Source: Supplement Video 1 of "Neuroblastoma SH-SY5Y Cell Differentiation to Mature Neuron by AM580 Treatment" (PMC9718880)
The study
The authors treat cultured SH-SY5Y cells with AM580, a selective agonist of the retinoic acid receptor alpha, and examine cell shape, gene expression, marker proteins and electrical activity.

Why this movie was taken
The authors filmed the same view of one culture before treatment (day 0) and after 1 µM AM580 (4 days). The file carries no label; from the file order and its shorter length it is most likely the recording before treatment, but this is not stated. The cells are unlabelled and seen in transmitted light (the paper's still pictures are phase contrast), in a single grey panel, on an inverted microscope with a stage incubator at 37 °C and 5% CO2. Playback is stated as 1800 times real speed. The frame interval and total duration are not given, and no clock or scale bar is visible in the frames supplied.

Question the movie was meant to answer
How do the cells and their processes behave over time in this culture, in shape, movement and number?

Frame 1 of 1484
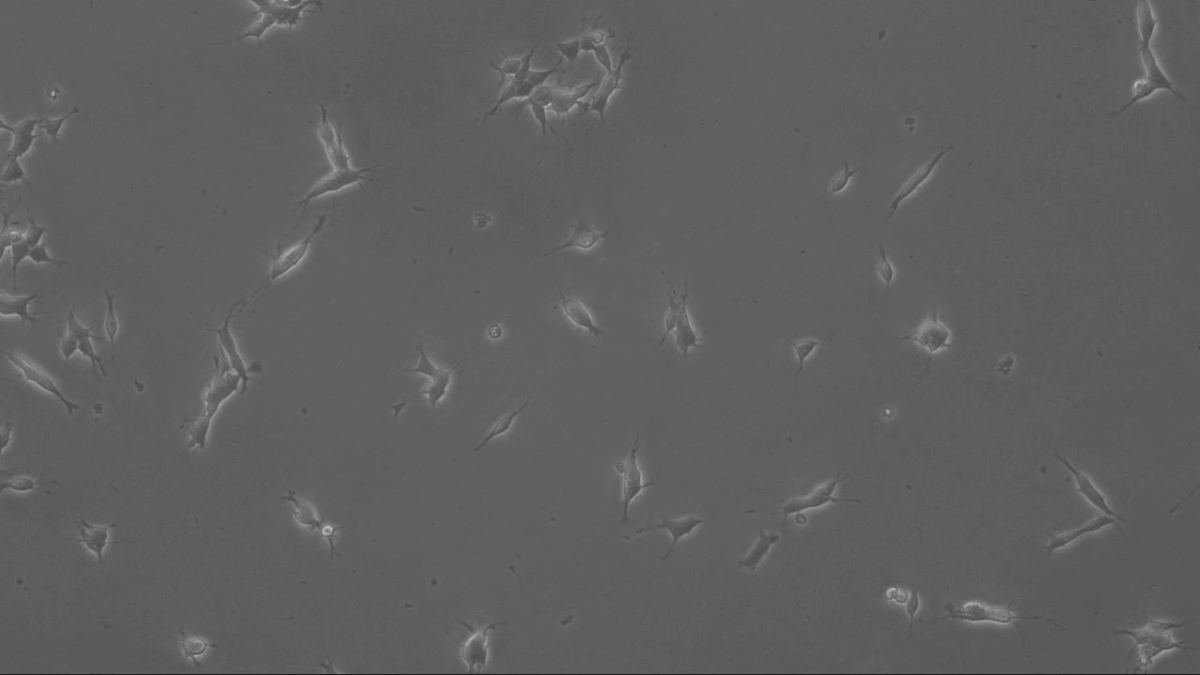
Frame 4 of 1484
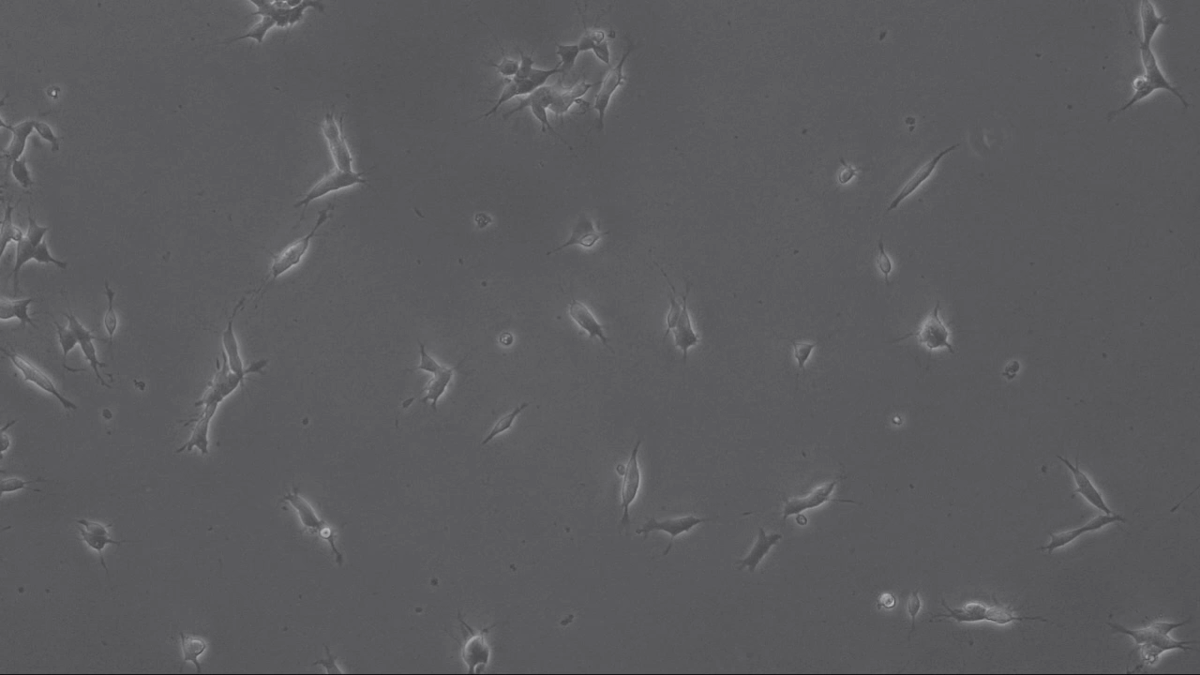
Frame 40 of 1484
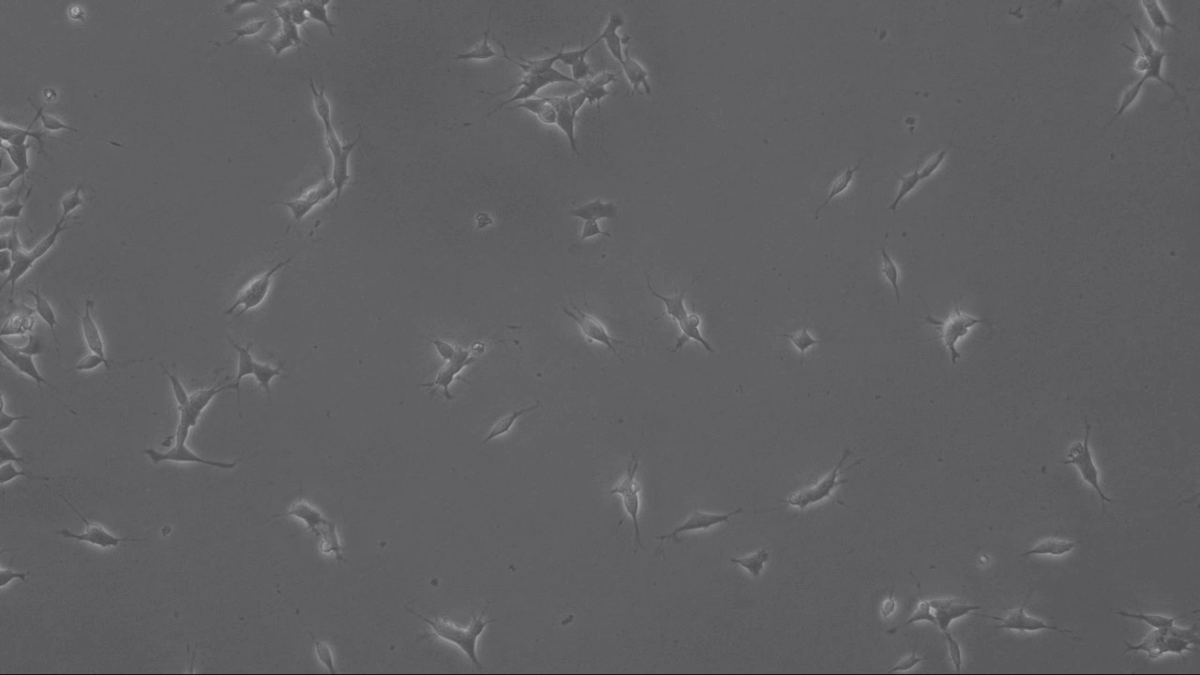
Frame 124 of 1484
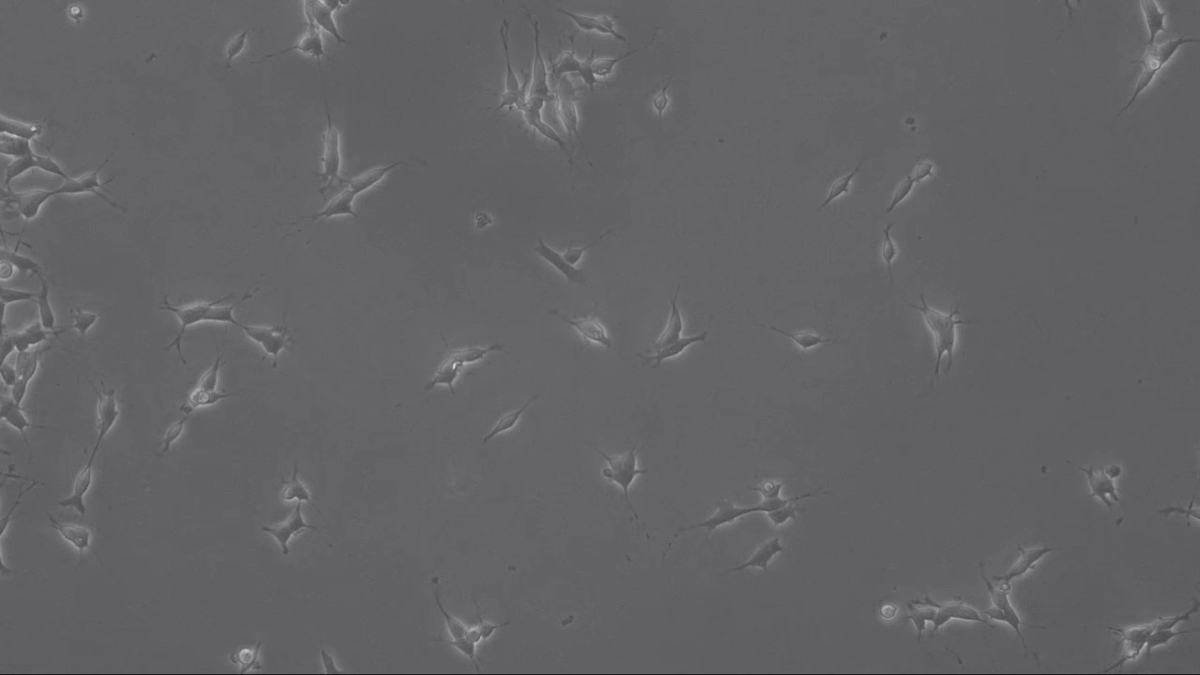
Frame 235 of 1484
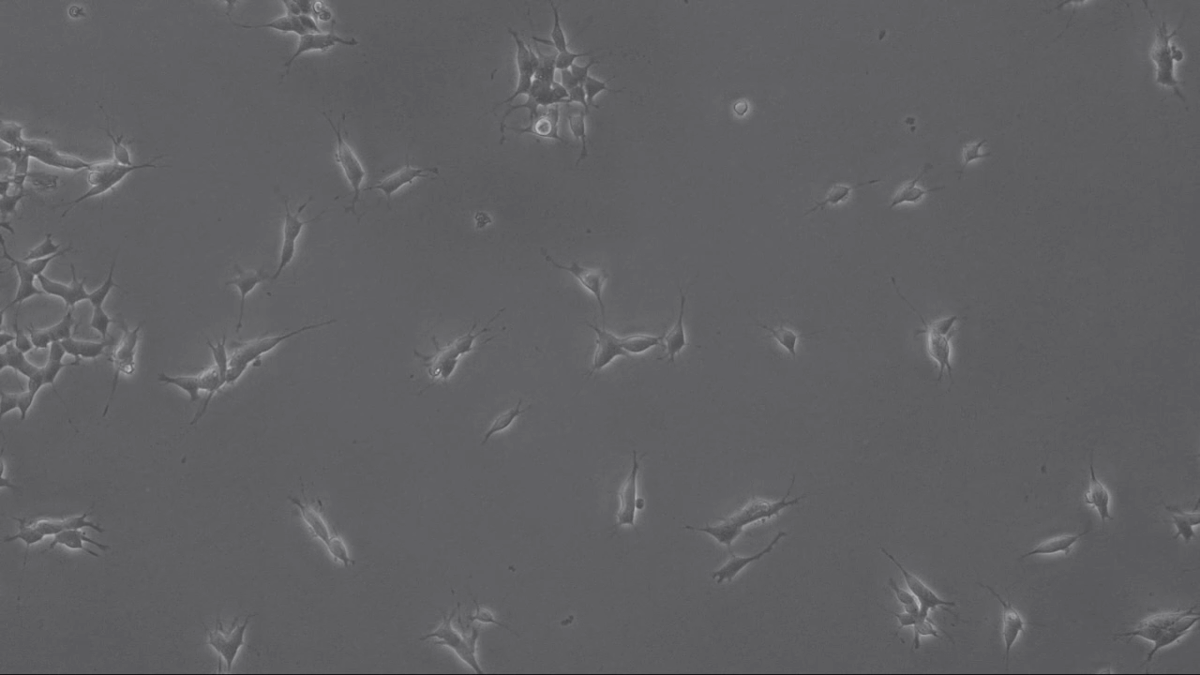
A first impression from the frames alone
The map of occupied sites is largely kept although cells move and swap partners all the time. Frames show: most places that hold a cell or group at frame 1 still hold one at 1483. Much of the bare ground between them stays empty, especially at the right of mid-field. Membership and shape meanwhile change repeatedly. Established: unbiased persistent crawling should blur such a map unless cells are slow or held. Inference: cells may be held by adhesive footprints, by matrix they deposit, or by attraction to neighbours, so the culture is motile but barely disperses. The notes describe cycling of groups but not this conservation of place.

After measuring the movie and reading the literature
Restless nerve-tumour cell groups rarely leave their spot
In one dish of neuroblastoma cells filmed for about a day, 15 to 17 of 18 places held at the start by a large cell or cell group were still occupied at the end, more than free drifting would leave, although the cells kept moving; places of small lone cells did no better than chance.

Cell identity was not tracked and the cause was not tested; this is one dish. With that said, the first reader's main point holds, in a narrower form.

SH-SY5Y cells crawl, round up, part and rejoin throughout the movie, yet the map of occupied places stops blurring. Its overlap with itself falls to 0.45 by 10 h and is 0.43 at 24 h. Independent drift with the measured steps would leave 0.04-0.17. Stage drift is about 1.5 px and no frames are spliced.

Place is kept by large objects, mostly groups of a few cells. At the last three instants sampled 15-17 of their 18 starting sites are occupied; drift simulations average 8.5 and never exceed 14. Small objects keep 3-4 of 7, as drift predicts. The bare ground is less empty than the reader thought, since two thirds of the field is visited at some time.

Whether a unit is truly confined can be judged at few places. Of 25 unselected boxes, three are isolated; in the two that stay occupied, both groups, mean squared displacement levels off within hours. Short tracks up to 4 h look near-diffusive, which goes against tight tethering of every unit, and two of five chosen sites still creep at 20 h. At one site two cells part and rejoin repeatedly.

The other movie is the same culture, field shifted, during treatment. Its map also stays correlated, but at 24 h one drift setting is not excluded. One unit stays apart from others in its box for about 48 h there.

Bare ground visited hours earlier is re-entered about 1.6 times as often as equally near, never-visited ground. Free simulated walkers lack this bias, while fixed-home and footprint models both show it. It fades with age of the visit, is absent in lone small objects before treatment though data are few, and has no consistent time direction. Cohesion within units is my leading explanation; footprint and sticky patches remain open.

The source paper does not report place-keeping. Confinement to visited ground by deposited footprints is established in epithelial cells (PMC8257581). What is left is a modest new case: counted site-keeping by SH-SY5Y groups. Replating single cells and pairs on plastic from which units were removed would decide the mechanism.

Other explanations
1. Independent free drift: against, the 24 h map and the site counts lie outside all simulated runs for the main movie. For, component tracks to 4 h look near-diffusive, and the simulation omits contact, birth, entry and refilling by other cells, all of which could raise occupancy. About 0.12.
2. Refilling of sites by unrelated cells: cell identity not tracked; unlikely at the two isolated units, possible in crowded places. About 0.2 as a large contributor.
3. Self-laid footprint: for, history ratio, weaker with age of visit (treated movie 1.71, 1.56, 1.39, 1.15 [0.88-1.53] at 2, 4, 8, 24 h). Against, no effect in lone small objects before treatment; reversed time gives 2.26 in the main movie and 1.36 in the other, so no consistent forward direction; 8 h (1.54 [0.78-1.70]) and 12 h (1.70 [0.33-2.86]) in the main movie are not significant. Simulated footprint (1.40-1.51) and fixed-home (1.10-1.67) models overlap, so this test cannot name the mechanism. About 0.3 as contributor.
4. Fixed sticky patches: for, long-held sites; against, fading history effect. About 0.2.
5. Shape jitter about a still body: reduced by matching centre distance; about 0.1 as sole cause of the history ratio.
6. Drift, splices, static debris: too small or excluded (debris near (864,228) and (839,201) masked).

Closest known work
PMC8257581 (opened, passages read), Cell migration guided by long-lived spatial memory, Nat Commun 2021: MDCK and Caco-2 cells, more mildly RPE1, leave footprints that restrict them to visited areas; fibronectin and laminin were stained on conditioned lines. Same: cells favour ground already visited and spread subdiffusively. Different: there, tracked single cells and direct conditioning tests, mostly with division blocked; here, dividing SH-SY5Y objects, no conditioning test, and place-keeping clear only in large objects. Left as new: the count of held sites for SH-SY5Y groups, and repeated parting and rejoining within one of them.
Seen only as search abstracts, not opened: PMC6324209 (subdiffusive migration models), PMC4837475 (germ cells motile yet held in position), PMC3847106 (SH-SY5Y adhesion and migration assays).
No SH-SY5Y site-fidelity paper appeared in the searches, which cover titles and abstracts only.

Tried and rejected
Component tracks for long MSD: most last under 6 h because units merge and split. MSD in boxes chosen because they persisted: replaced by all 25 unselected boxes, of which 3 were isolated enough to use. An earlier claim of one unit confined to 72 h and about five days was withdrawn: its box is clean only to about 48 h in the second movie. The random-place comparison was replaced by a drift simulation. History test without centre-distance matching replaced by the matched one. Time reversal did not separate mechanisms. A mask-based check of the join between movies failed with an error, so the join rests on a check. Individual cells were not counted or tracked; partner swapping rests on pictures.

